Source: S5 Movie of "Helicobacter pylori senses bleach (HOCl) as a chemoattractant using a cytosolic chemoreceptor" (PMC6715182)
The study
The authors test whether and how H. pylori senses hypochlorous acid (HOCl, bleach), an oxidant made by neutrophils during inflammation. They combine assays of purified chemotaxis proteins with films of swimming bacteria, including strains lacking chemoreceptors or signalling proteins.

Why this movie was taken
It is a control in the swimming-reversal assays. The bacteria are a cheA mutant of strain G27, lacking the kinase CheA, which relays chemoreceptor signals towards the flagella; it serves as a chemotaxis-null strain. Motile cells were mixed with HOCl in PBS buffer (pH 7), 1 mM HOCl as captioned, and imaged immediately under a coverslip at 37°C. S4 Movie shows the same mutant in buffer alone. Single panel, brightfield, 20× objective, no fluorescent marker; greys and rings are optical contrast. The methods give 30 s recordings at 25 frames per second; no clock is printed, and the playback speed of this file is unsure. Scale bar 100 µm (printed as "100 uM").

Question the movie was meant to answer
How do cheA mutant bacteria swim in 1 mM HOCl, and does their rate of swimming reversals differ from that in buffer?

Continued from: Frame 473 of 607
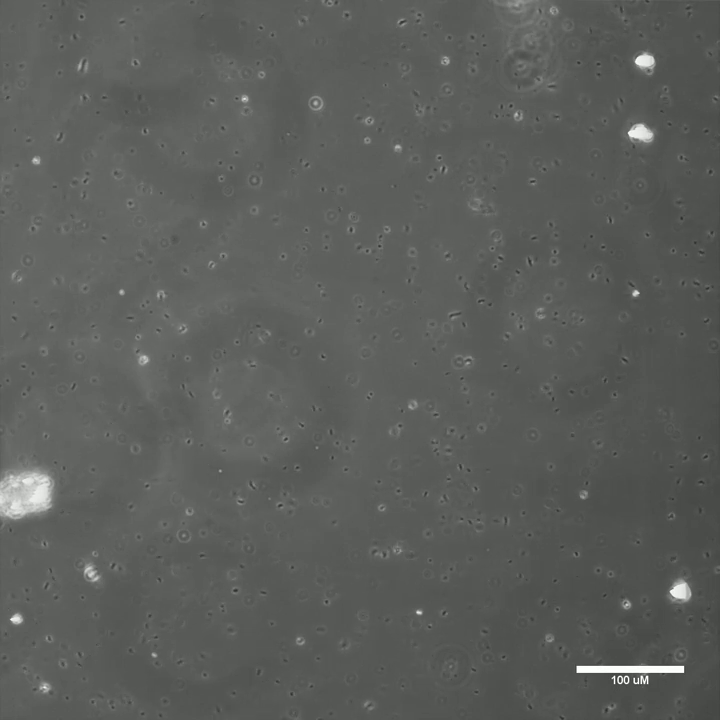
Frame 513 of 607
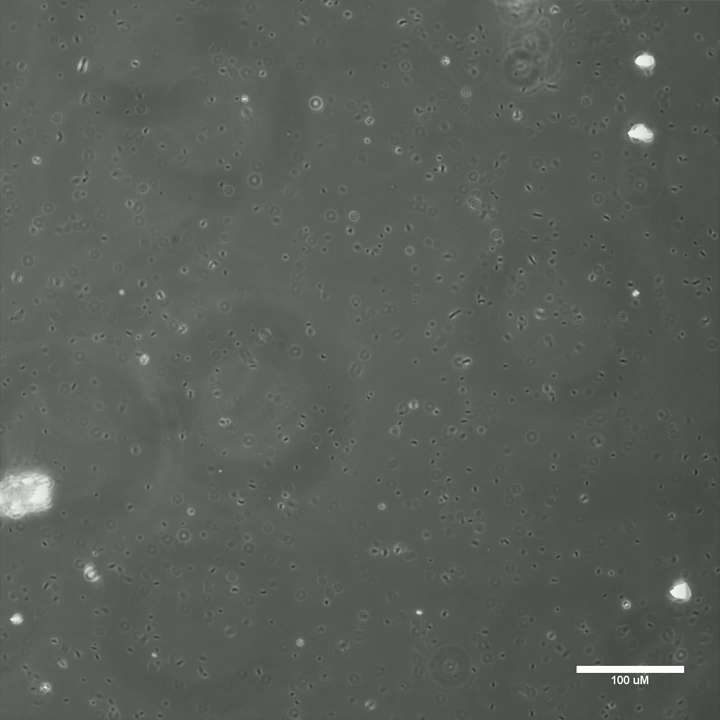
Flagellar motors still drive directed swimming in dozens of *cheA* cells about 20 seconds into the recording at 25 frames per second. Upper right of centre, a rod leaves the side of a bright, stationary clump and heads right, roughly along its own axis. It covers about 35 µm in the last 36 frames, around 25 µm per second, without backtracking. Its neighbours hold still, so it is swimming rather than drifting.

Just above its path, the circler keeps lapping clockwise on a loop only 9 to 10 µm wide, about two and a half laps in 40 frames at about 45 µm per second. It is swimming round the loop, not pivoting on the glass, and shows no backward turn.

The bent pair near the centre changes shape for the first time: its two halves open out into one nearly straight rod, which tilts without travelling. They are probably sister cells still joined end to end by a flexible junction. The rings across the field in the last frame are a video refresh, not damage. No clear reversal appears among these swimmers.

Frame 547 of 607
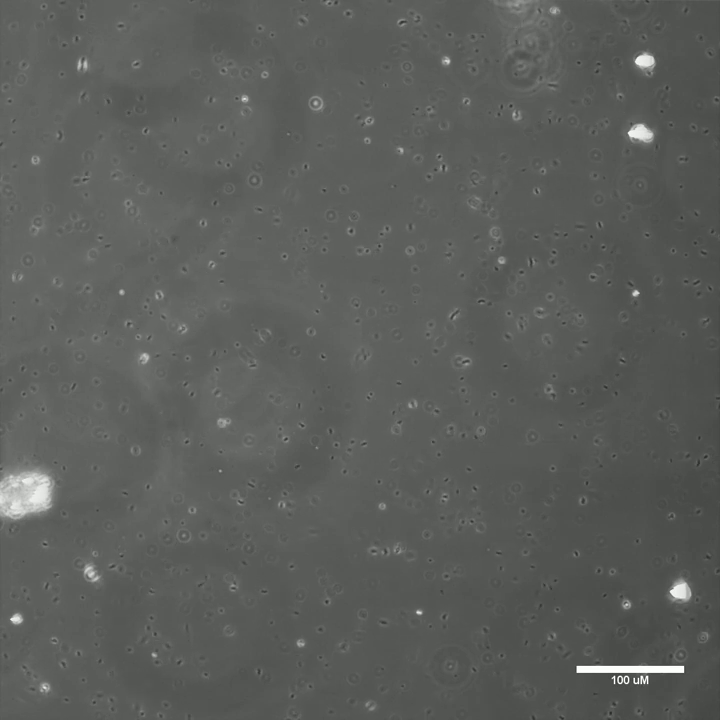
*cheA* cells keep their flagellar motors turning steadily about 22 seconds into the recording, if it runs at 25 frames per second. The rod upper right of centre carries on rightward, roughly along its axis, covering about 40 µm in 34 frames, near 30 µm per second, with no backtracking. It has not slowed since the last interval, so HOCl shows no sign of draining its energy supply.

Just above its path, the circler makes two more clockwise laps at over 40 µm per second on its small loop. It has now turned in one sense since the film began, with no backward step seen, which fits motors locked in one direction without CheA-dependent switching.

The pair near the centre stays nearly straight, tilted and in place. One stationary cell below these swimmers turns from dark to bright, probably by tilting or changing depth. Other swimmers cross the field among neighbours that stay put, and none of these runs shows a clear reversal.

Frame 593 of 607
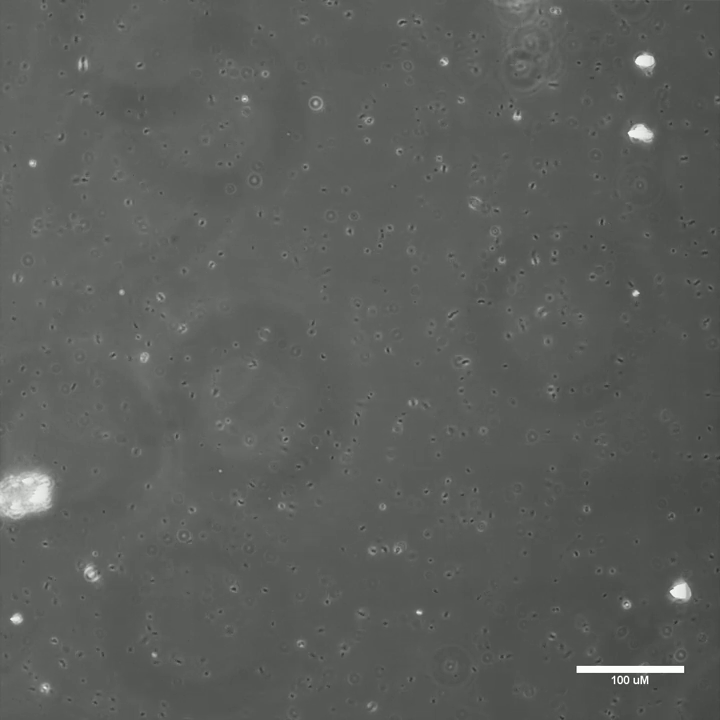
The joined pair near the centre begins to flex hard about 24 seconds into the recording, if it runs at 25 frames per second. For most of the interval it lies as one straight, tilted rod. It then swings nearly crosswise within about six frames, folds at its middle into a shallow V and swings back, all without leaving its spot. A swing of roughly 40 degrees in a quarter of a second is much faster than Brownian rotation would allow for a body this long, and no swimmer passes close by. Flagella on one or both halves are therefore probably working against an attachment to the glass. A back-and-forth swing could come from buckling at the junction, so it is not evidence of a motor switch.

Elsewhere swimming is undiminished. The circler completes about three clockwise laps at over 40 µm per second on a loop 8 to 10 µm wide. Below and left of centre, another tight circler breaks out of its loop and runs about 60 µm rightward without reversing. Most other cells stay intact and in place, with no general lysis or clumping.

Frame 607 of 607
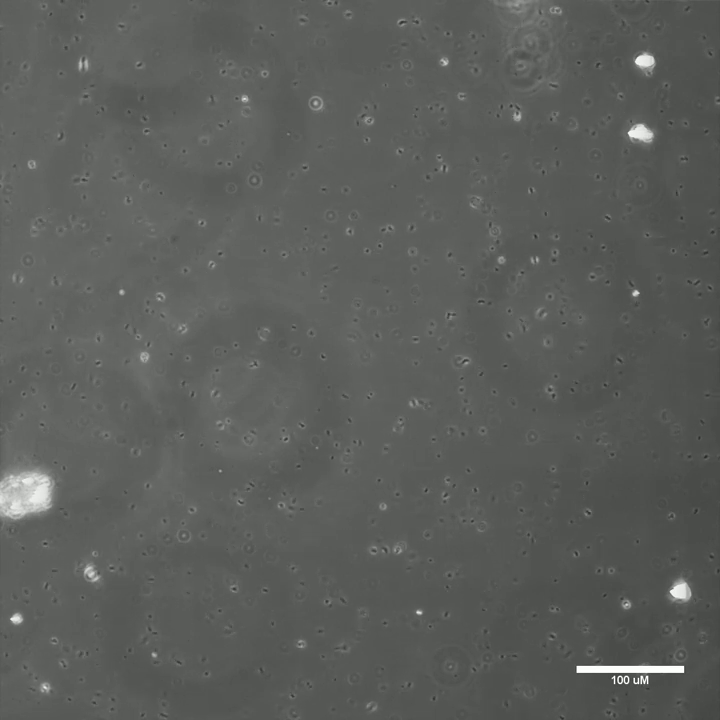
The movie ends after about 24 seconds, at 25 frames per second, with the joined pair near the centre flexing vigorously. In this half-second its two halves fold into a sharp bend, then into the opposite bend, still without leaving their spot. Flagella are probably driving this, because it is too fast for Brownian motion of so long a body; whether any motor switches is not resolved. The circler covers most of another clockwise lap in its small loop.

Over the whole film, about fifty cells swim at any moment in 1 mM HOCl, as many and as fast at the end as at the start. HOCl therefore did not stop the motors or drain their power within this time. Nearly every loop runs clockwise, and the circler followed from the first frame never turned back. A handful of cells did appear to back up along their path, mostly after slowing or meeting another cell. Switching without CheA is thus rare rather than proven absent, and the many stationary cells cannot be blamed on HOCl from this film alone.

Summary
*H. pylori* swims by turning a polar tuft of flagella with ion-driven motors. From other work, chemoreceptors act through CheA and CheY to make the motors switch, which produces reversals; without CheY the motors turn only counterclockwise and push (PMC7834020). These *cheA* cells lack that relay, yet about fifty of several hundred swam at any moment in 1 mM HOCl. Swimmer number and typical speed (about 25–30 µm/s, fastest about 50 µm/s) stayed level for the film's 24 s at 25 frames per second. They made smooth arcs, nearly straight runs (one over 100 µm, at about 12–15 s) and tight loops about 8–25 µm wide. One circler went round clockwise from first frame to last at about 35–50 µm/s while its loop shrank from about 18 to about 9 µm. A handful of cells appeared to back up along their path. A joined pair near the centre straightened at about 20 s and flexed vigorously in the last second. Most cells barely moved, and general lysis or clumping was not seen. The rings appearing together at frames 129, 257 and 513 are periodic video refreshes and say little about the cells.

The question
The movie, with its buffer partner, largely answers this. In HOCl the *cheA* cells swim smoothly and reverse rarely. One automated search for sharp back-ups gave about 0.02 per swimmer-second here (24 in about 1,240), 0.01 in the *cheA* buffer film (2 in about 250), and 0.3 and 0.2 in the wild-type buffer and HOCl films. By eye, only about four to six of the 24 here look like real back-ups, and the wild-type counts include some jitter. The *cheA* rates are therefore similar, roughly ten times below wild type, and give no sign that HOCl makes motors switch by another route. Typical speed also matches buffer (about 31 µm/s for clear swimmers in both). Limits: the buffer film has few swimmers, so a small difference could be missed; reversals briefer than about 0.1 s would be lost; each condition is one film; and the actual HOCl dose is uncertain.

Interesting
1. Same-sense circling. About forty loop sites run clockwise and about three run the other way, one of them a wide loop of about 60 µm. In the wild-type films curves go both ways, as expected if reversing cells alternate between pushing and pulling near glass. The few curved *cheA* tracks in buffer are mostly counterclockwise, probably because the opposite glass was in focus. I am confident of the directions here, and moderately of the cause: motors locked in one sense near one surface. Tracking at known heights with labelled flagella would test it.

2. Rare back-ups without CheA. Near frames 49, 203, 293 and 385, cells slow, stop and leave close to the way they came; at least two do so beside another cell. I am fairly sure of the paths but not the cause, which could be spontaneous switching, deflection or a turn in depth. High-speed films of *cheA* and *cheY* mutants with labelled flagella would separate these.

3. Mixed motility and a flexing pair. Swimmers pass neighbours that stay put throughout. The buffer film has fewer swimmers still (about ten at once), so HOCl is unlikely to be the main cause; sticking, missing flagella or preparation may be. The joined pair folds one way and then the other faster than Brownian motion should allow, so probably some stationary cells are attached but powered. Paralysed-flagella mutants and membrane-potential dyes would test this.

